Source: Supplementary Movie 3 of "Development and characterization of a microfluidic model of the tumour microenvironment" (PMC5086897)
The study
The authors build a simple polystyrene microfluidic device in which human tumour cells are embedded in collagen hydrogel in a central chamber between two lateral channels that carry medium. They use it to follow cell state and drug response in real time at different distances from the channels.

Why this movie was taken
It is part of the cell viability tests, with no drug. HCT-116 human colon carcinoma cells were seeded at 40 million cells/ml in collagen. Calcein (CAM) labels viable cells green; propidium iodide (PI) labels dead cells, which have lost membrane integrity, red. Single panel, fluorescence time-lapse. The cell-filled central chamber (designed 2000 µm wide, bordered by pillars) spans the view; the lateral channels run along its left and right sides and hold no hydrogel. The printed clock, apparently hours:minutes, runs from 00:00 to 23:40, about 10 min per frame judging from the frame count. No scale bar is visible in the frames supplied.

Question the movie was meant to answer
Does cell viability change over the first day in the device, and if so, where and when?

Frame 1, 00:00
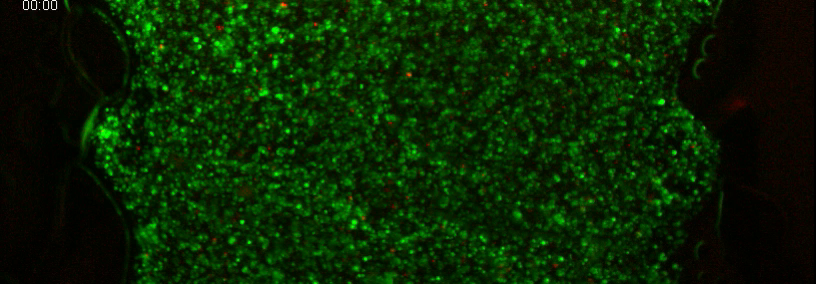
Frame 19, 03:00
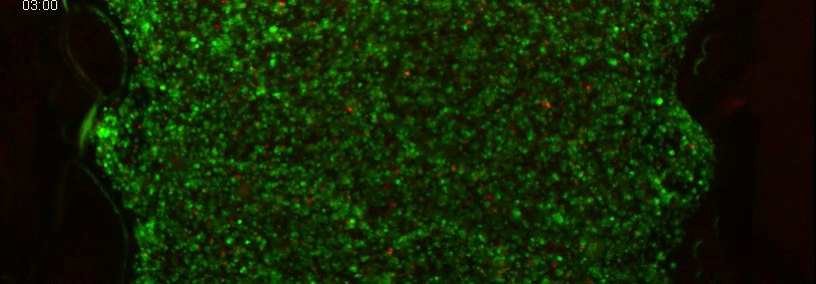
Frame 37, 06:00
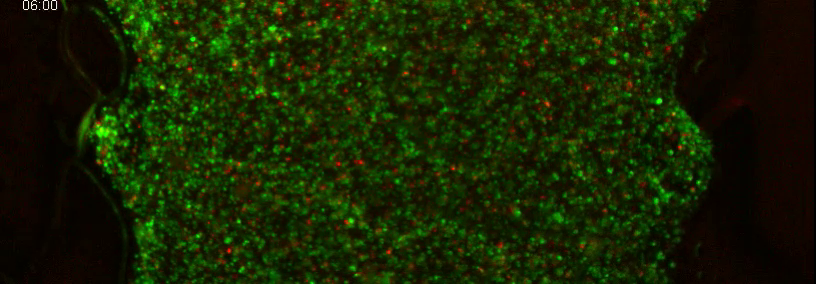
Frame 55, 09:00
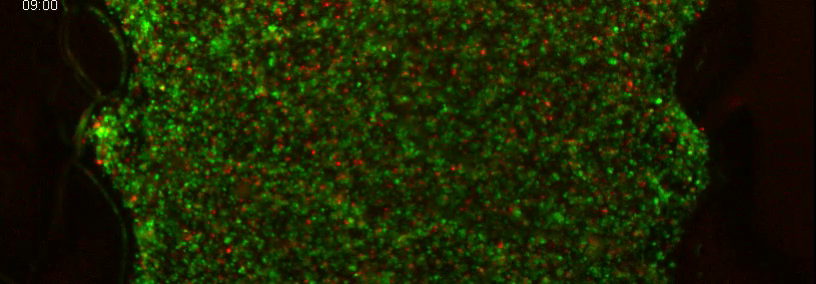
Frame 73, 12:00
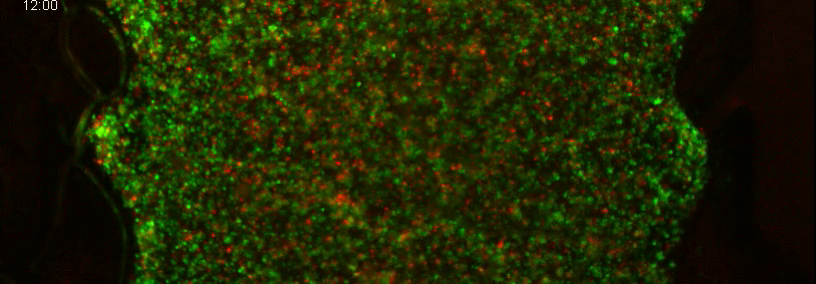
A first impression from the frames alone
Early dead cells appear to lose their PI signal, so PI may not add up as a cumulative death count. Seen: the strongest PI-positive cell in the core at 00:00 stays prominent to about 04:00, is clearly weaker by 06:00-06:40, and is hard to tell from its surroundings by about 10:00, while new PI-positive cells appear nearby. The notes treat PI as a signal that only grows or saturates. Known: dead cells can lose nucleic acid staining as nuclei degrade, and PI can also bleach. Inference: if PI lasts only some hours per cell, the slow phase after 16:00 could hide continuing deaths balanced by fading of older ones, and the static appearance of the core would not mean its vulnerable cells are exhausted.

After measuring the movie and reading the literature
First dead cells fade; later dead cells mostly stay
In one day-long film of tumour cells in a gel, most cells already marked dead at the start (69 of 84) lost over half of their red dye within eight hours, whereas most cells that turned red later in the same film (153 of 198) did not, so the dye misses some of the earliest deaths but only slowly loses later ones.

Is propidium iodide (PI) a running total of deaths here? The cause of any fading cannot be settled from this film: it has no DNA counterstain, z-stack or pre-killed control. What can be settled is which cells fade.

The cells that are red at the start do. After removing gel drift (about 2 pixels) and local background, 69 of 84 starting spots fall below half within 8 h of their peak; the median half-time is 3.7 h at a stricter threshold (n=68). A wider search lowers the share to 61%. The named cell behaves this way but later than first judged: 98-100 of 124 at 6:00-6:40, 53 at 10 h, 9 at 16 h.

Part of the early fall is shared: calcein spots also lose about a quarter in two hours. After that they part: from 2 to 6 h green keeps 0.96, early red 0.61. In the same frames newly red cells rise to 1.28 while early ones drop to 0.60. Synthetic fading spots placed in the crowded core were recovered correctly, so similar loss in later cells would have shown.

It mostly did not. Of 198 cells turning red at 2.5-10.2 h, 45 fell below half 8 h after peak; of 50 born at 10-12 h, 18 did. Ageing does not explain it: later cells aged 4-14 h keep about 0.87 per 4 h, starting cells 0.53-0.62 over their first hours. That slow 12% loss means red is not strictly cumulative, and may be bleaching.

Does fading hide deaths late on? Resolved spots do balance from 16.2 to 23.3 h (35 of 305 lost, 37 gained), and after 19.8 h losses exceed gains (15 v 2). But core red still rises from 54 to 68 with 1.6% of pixels falling, so a large hidden turnover is unlikely, not excluded.

I infer that the starting cells died in handling and were losing DNA; serum DNases do this to necrotic cells. Sinking out of focus is the best rival: spots broaden by 4 h, though width then stays flat while flux falls from 500 to 337.

The nearest paper, on bacteria, shows both stable and fading PI with DNA loss. The source paper's Fig 3, Fig 6, Supporting Fig 3 and Methods do not follow single PI cells, and PI in Fig 3B grows to day 6. Movie 4 has no PI. This is a modest, useful caution from one movie.

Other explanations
1. Sinking or focus loss of loose early dead cells (20%). For: gel shifts ~2 px in the first hours; green dims 25% then; spots broaden (r2/r0 0.31 to 0.40 by 4 h). Against: from 4 to 8 h width is flat (0.40-0.41) while flux falls 500 to 337; later-born spots broaden as much (0.39 to 0.51) with flux up; green holds 0.96 from 2 to 6 h. Not excluded without z-stacks.
2. Photobleaching (12%). For: slow loss of ~12% per 4 h in later cells fits it. Against as cause of the fast fade: newly red cells in the same frames rise; later cells aged 4-14 h lose far less per exposure. Escape: longer-lasting PI uptake in later cells.
3. Initial high PI dose then washout (10%). For: CAM/PI perfused through the channels. Against: core and edge fade alike (41/48, 28/36), many spots reach background.
4. Gain, crowding, tracking, compression (5%). Against: injection and same-frame tests. For: wider search weakens the number to 61%.
5. Uptake by neighbours (3%): not testable.

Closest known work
Nearest: PMC5007472 (opened), microfluidic single-cell PI time-lapse: some dead bacteria lose PI faster than bleaching (1-3%), with reduced DAPI, while others hold stable plateaus. Same: two PI fates, loss beyond bleaching. Differs: bacteria under antibiotics. Left as new: human tumour cells in hydrogel, and the split between cells red at the start and later ones.
PMC8323900 (opened): states that serum DNase1 and DNase1L3 dissolve DNA in necrotic cells; mechanism only.
PMC5574961 (opened): SYTOX Green bleaching distorts kinetics; a rival.
PMC3599614 (opened): neuron imaging; nothing on PI loss in the passages returned.
All ten searches used found no mammalian 3D report; titles and abstracts only, so this is weak evidence of absence, and the effect may well be practical lore.

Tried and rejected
Gain or lamp (same-frame rise of new spots). Tracking loss (contrast survives a wider search but shrinks). Dependence on channel distance, brightness, green (none significant). Ageing as the whole cause (later cells aged 4-14 h keep 0.78-0.90 per 4 h). A PI lifetime of a few hours for all dead cells. Births at 0.8-2.2 h: n=12, retention 0.82 [0.31-1.03], undecided.

